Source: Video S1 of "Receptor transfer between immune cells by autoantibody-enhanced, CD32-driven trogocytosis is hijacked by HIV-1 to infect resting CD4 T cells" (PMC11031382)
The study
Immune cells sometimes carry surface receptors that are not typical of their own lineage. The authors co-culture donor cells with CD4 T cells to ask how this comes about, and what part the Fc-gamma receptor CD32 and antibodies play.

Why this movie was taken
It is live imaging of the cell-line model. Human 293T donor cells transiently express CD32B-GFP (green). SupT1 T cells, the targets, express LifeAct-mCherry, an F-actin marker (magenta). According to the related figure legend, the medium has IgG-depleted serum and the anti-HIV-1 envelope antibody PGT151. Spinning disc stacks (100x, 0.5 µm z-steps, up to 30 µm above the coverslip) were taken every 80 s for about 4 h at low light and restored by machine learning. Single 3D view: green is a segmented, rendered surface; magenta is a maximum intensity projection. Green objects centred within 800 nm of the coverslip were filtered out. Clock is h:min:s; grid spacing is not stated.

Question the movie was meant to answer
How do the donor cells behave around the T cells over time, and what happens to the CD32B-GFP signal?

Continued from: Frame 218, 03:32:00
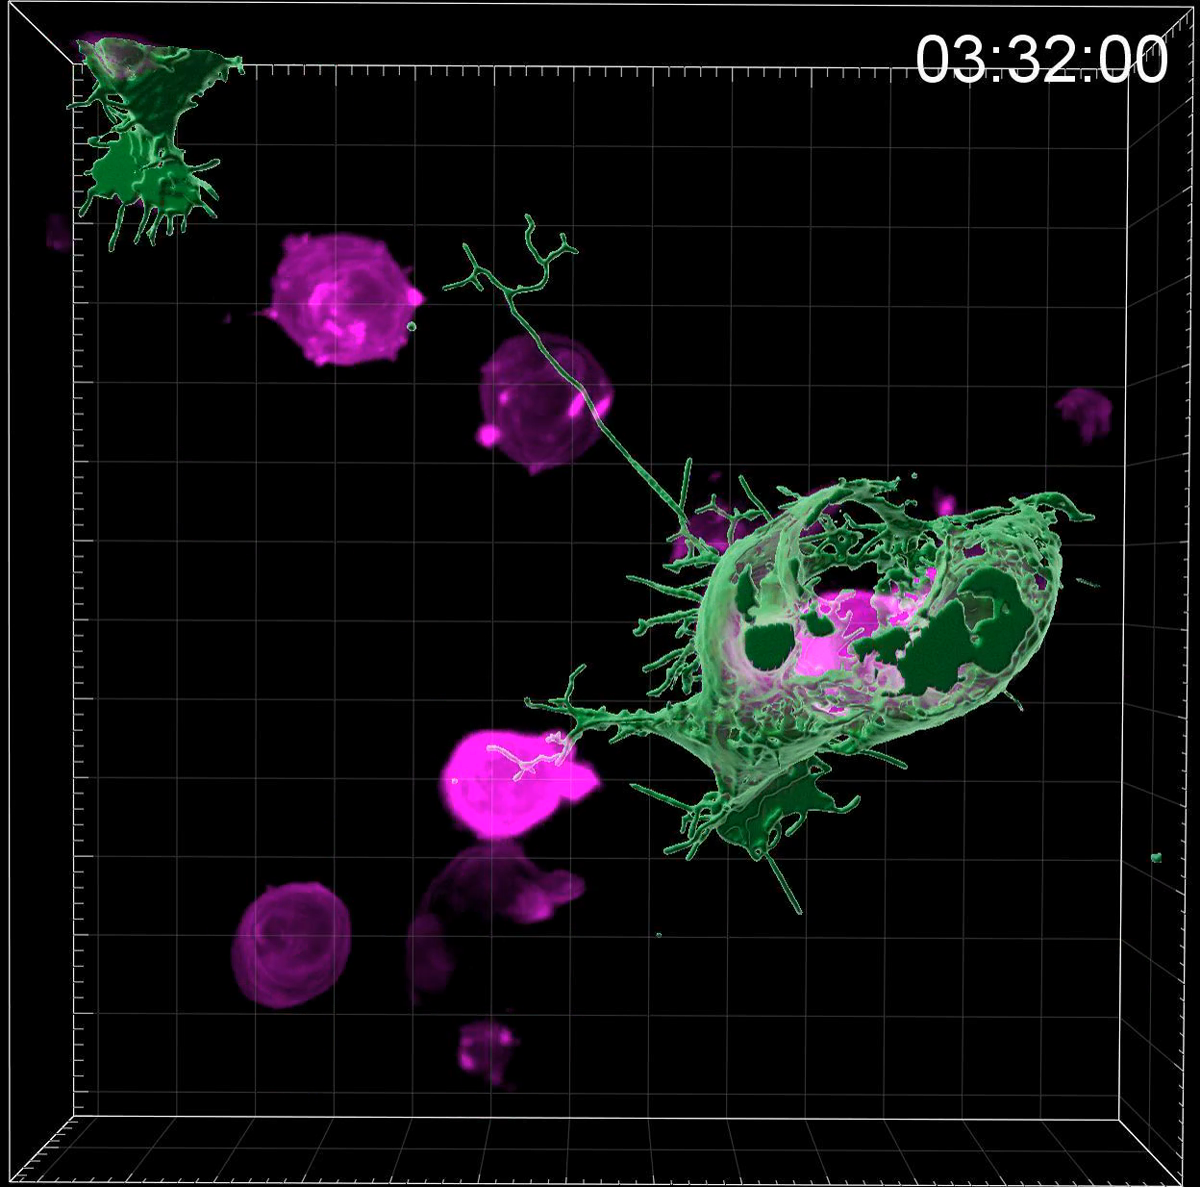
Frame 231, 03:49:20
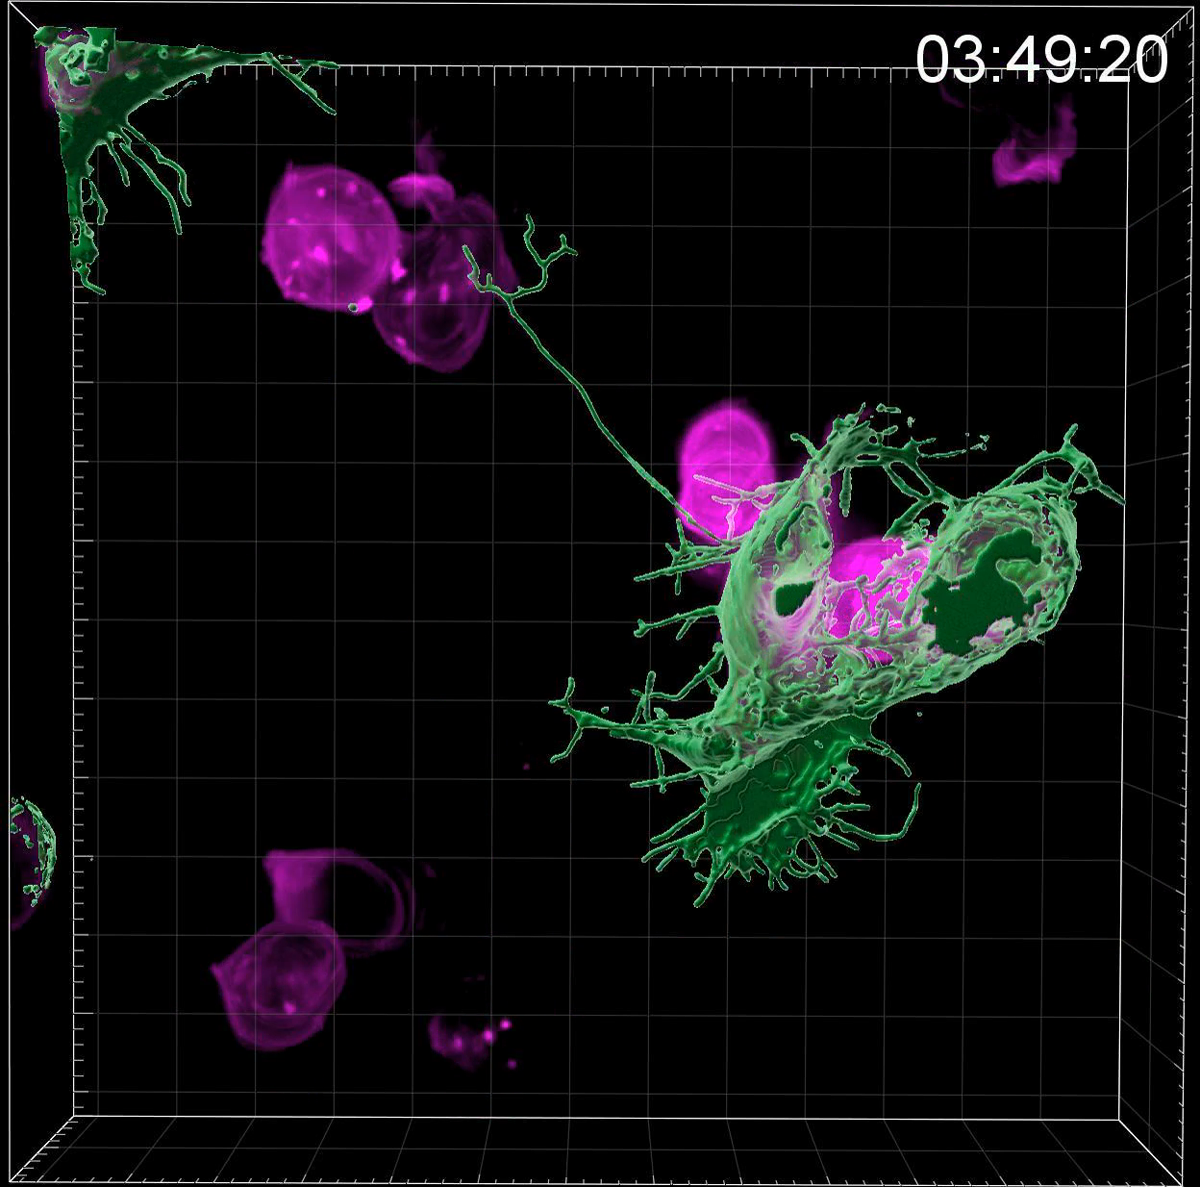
The first T cell keeps its CD32B-GFP speck as it shifts farther from the stalk, nearly an hour after a gap first appeared between them. The thread it had drawn out retracts by 3:36, leaving the other stalk tips in place. The T cell beneath the stalk leaves at about 3:37 and presses against the first T cell, with the speck at their border, so ownership is briefly unclear; by 3:49 it lies at an F-actin-rich spot there.

The strongly F-actin-positive T cell moves along the donor's flank, from the side process to the stalk base, in about ten minutes. Donor filopodia overlie it; it pushes out a necked lobe, then compacts by 3:49. The filopodia probably slow it without stopping its actin, and no detached patch is clear amid the overlap.

The migrating T cell shifts within the cleft, reaching its outer mouth around 3:40 before returning, so it is held loosely. A flat donor sheet spreads and sprouts filopodia, suggesting renewed actin-driven adhesion. Another donor, at the field corner, also spreads a broad sheet and sends processes toward the first T cell. An object at the field's side edge, with curved CD32B-positive sheets over weak F-actin-channel signal, resembles the second donor seen earlier more than a decorated T cell.

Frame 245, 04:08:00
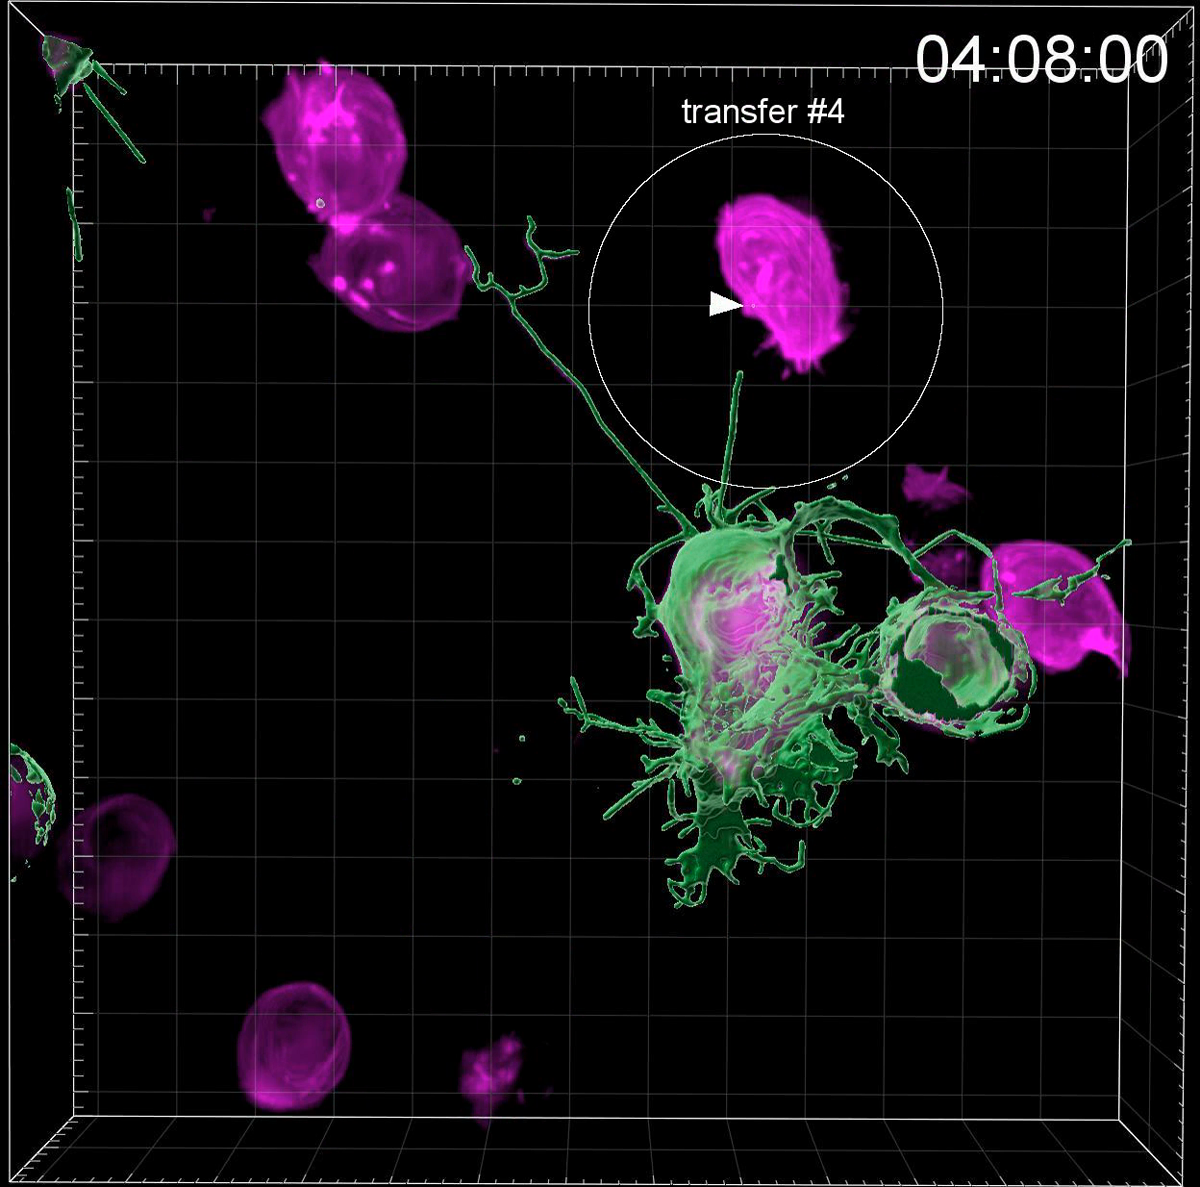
The strongly F-actin-positive T cell breaks away from the donor, probably drawing out its membrane as it goes. At 3:54 a CD32B-positive thread still reaches its rear; by 3:56 the cell has travelled more than a cell length and the thread ends just short of it. The thread lengthens as the cell retreats until about 4:01, suggesting a tether under tension, then shortens, probably after release. A second, broken line of fragments vanishes by 4:01. At 4:08 the authors mark a fourth transfer on this T cell. The speck is tiny and no break is seen. None was resolved on the free cell before 4:08, but it carried a similar speck until 3:33, so new transfer and re-exposed old receptor are both possible.

The migrating T cell leaves the gap between the mounds by about 4:01 and then probably joins another T cell at the far flank, so engulfment is unlikely. The mounds separate into two bodies linked by thin processes, favouring two donors or late division. The flat sheet shrinks into loops.

The first T cell still bears its receptor speck, more than an hour after its gap from the thread first appeared, supporting stable capture.

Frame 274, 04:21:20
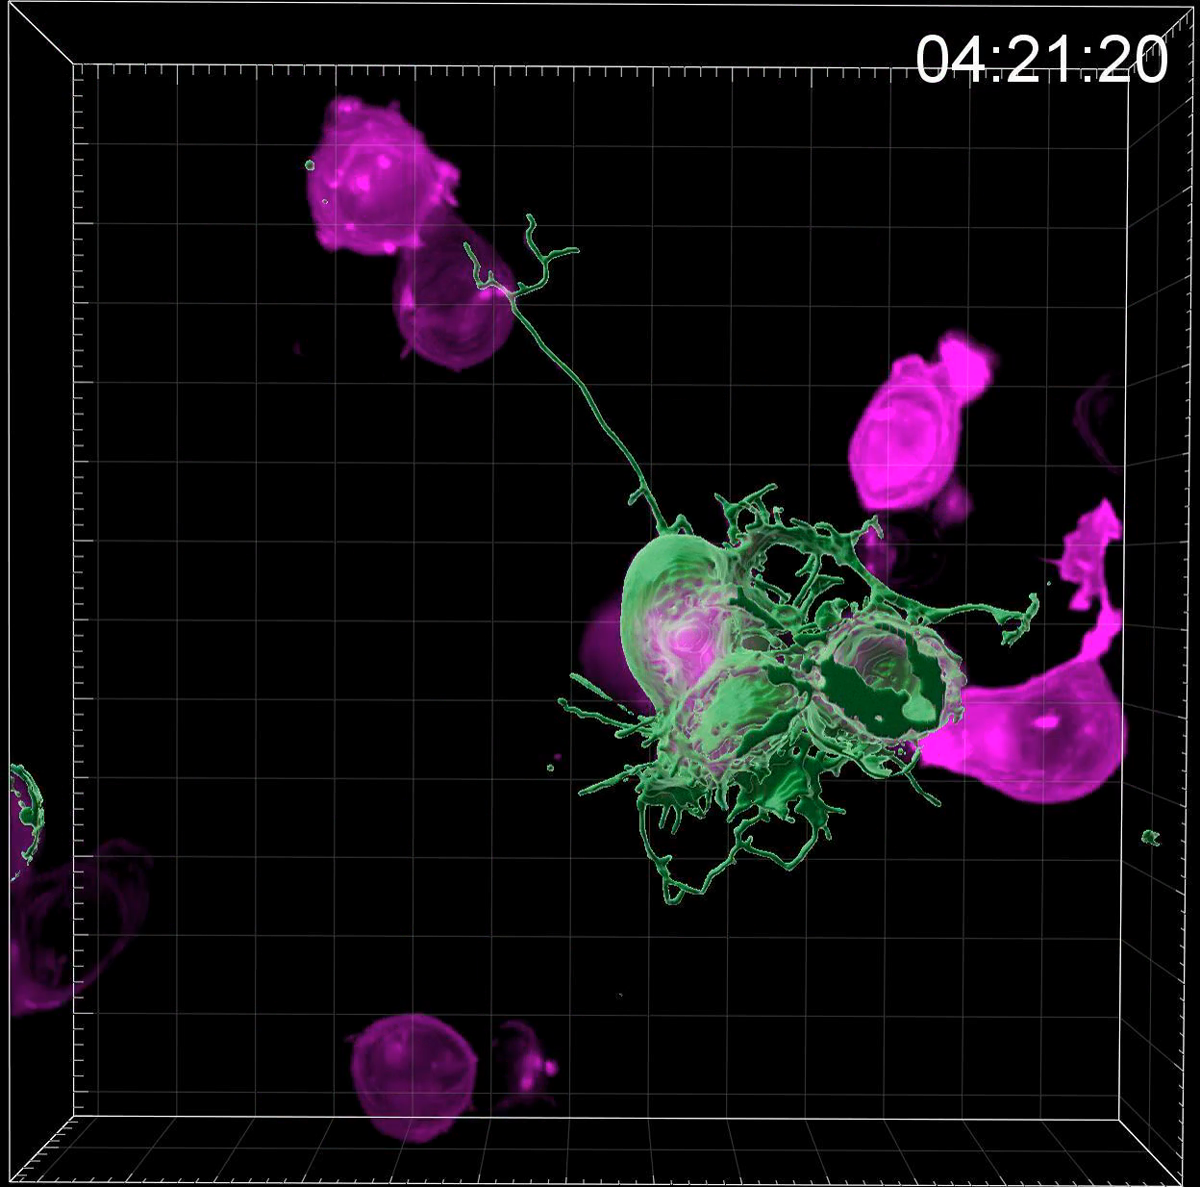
The donor membrane goes on retracting after the T cell leaves. The CD32B-positive thread that pointed to the strongly F-actin-positive T cell is gone by 4:09, which supports tether release. A tiny speck stays on that T cell in several frames from 4:09 to 4:17 as it rounds and stretches, strengthening the fourth marked transfer. At 4:18 the cell lays a lobe over donor processes again, and by 4:21 it sits beside the donor's far body with an F-actin-rich lobe pointing away and no resolved speck, so its retention is unproven.

At the donor's rear, the flat sheet withdraws by 4:21, leaving looping threads whose outermost point stays put, probably coverslip-anchored retraction fibres. The two donor bodies move closer again, joined by lacy membrane.

A dim T cell emerges from under the donor's stalk-side flank; F-actin signal had shown through that body throughout, so it is probably a different cell from the migrating one. Another presses a broad foot against the far body.

The first T cell still carries its receptor speck, now on the side away from the stalk. Its neighbour slides beneath the stalk tips, with F-actin-rich spots where they cross. The tips deflect with its actin-rich front at 4:10 and spring back by 4:12, suggesting adhesion and pulling without clear transfer.

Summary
The 293T donors keep most of their CD32B-GFP on their own surface, but extend it to SupT1 T cells along filopodia and retraction fibres. At the start a filopodial bundle already overlies a T cell. By about 0:33 a blebbing lobe has advanced along it, and between 1:42 and 1:45 the lobe collapses, leaving threads that merge into a long stalk. T cells crawl with F-actin-rich lobes, slide along or under the donors, pause, and usually leave.

Small receptor specks appear on a few T cells. The authors mark transfers at about 0:45, 2:45, 3:16 and 4:08. The third is the clearest: the first T cell draws out a thread that still reaches it at 2:50:40, and at 2:52 a speck lies on the cell with a gap to the thread. The two meet again around 2:56 and 3:06 to 3:08, then stay apart, and the speck can be followed for about 90 minutes, to 4:21. Adhesion, pulling by the T cell and thread breakage probably produce this, as in trogocytosis; in other systems trogocytosis also delivers small puncta soon after contact (PMC3022012), and pulling on protrusions is proposed to sever their tips (PMC11257967). By 4:21 the donor mass has become two bodies joined by lacy membrane, through late division or because two donors overlapped.

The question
The movie answers this partly. Donors probe, advance, retract and leave membrane threads around mobile T cells, and tiny amounts of CD32B-GFP end up on some of them. The frames from 2:50 to 3:22 support contact-linked transfer best. In the first event, specks appear within 80 s of the first filopodial overlap. In the second, the T cell points a spike at another donor's process one frame before its specks appear. In the fourth, the thread is well seen but the cell had carried a speck earlier. Unmarked specks on other T cells, one followed from 1:25 to 1:57, have unseen sources, so vesicles or earlier encounters remain possible. No membrane break is seen directly, and projection cannot separate attachment from uptake. Without a no-antibody comparison, the movie cannot show what PGT151 contributes.

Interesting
1. Most of the stalk's branched tips barely move from 1:33 to 4:21 while the donor reshapes; exceptions are the branch drawn out by the first T cell and brief deflections, at 3:28 and 4:10, that spring back as T cells cross. They are probably coverslip-anchored retraction fibres that leave receptor within reach of passing T cells (position: high confidence; role: moderate to low). Integrin labelling, a less adhesive coating and laser cutting of the stalk could test this.

2. T cells show F-actin-rich spots where they meet the stalk, at 3:06, 3:22 and 4:21, and the stalk bends with them. These could be adhesion or gripping sites that help tear membrane, though overlap could mimic them (moderate). Unprojected stacks, with and without PGT151 or with T-cell actin inhibited, would help.

3. Specks often ride on the trailing side of moving T cells, and the first T cell's speck faces the stalk at 3:22 but lies on the far edge at 4:21. Cortical flow or cell rotation could carry surface-held receptor (moderate to low, since identity is inferred). Photoconvertible CD32B could track the specks, and a cell-impermeant GFP quencher or anti-CD32 surface staining could separate surface from internal receptor.

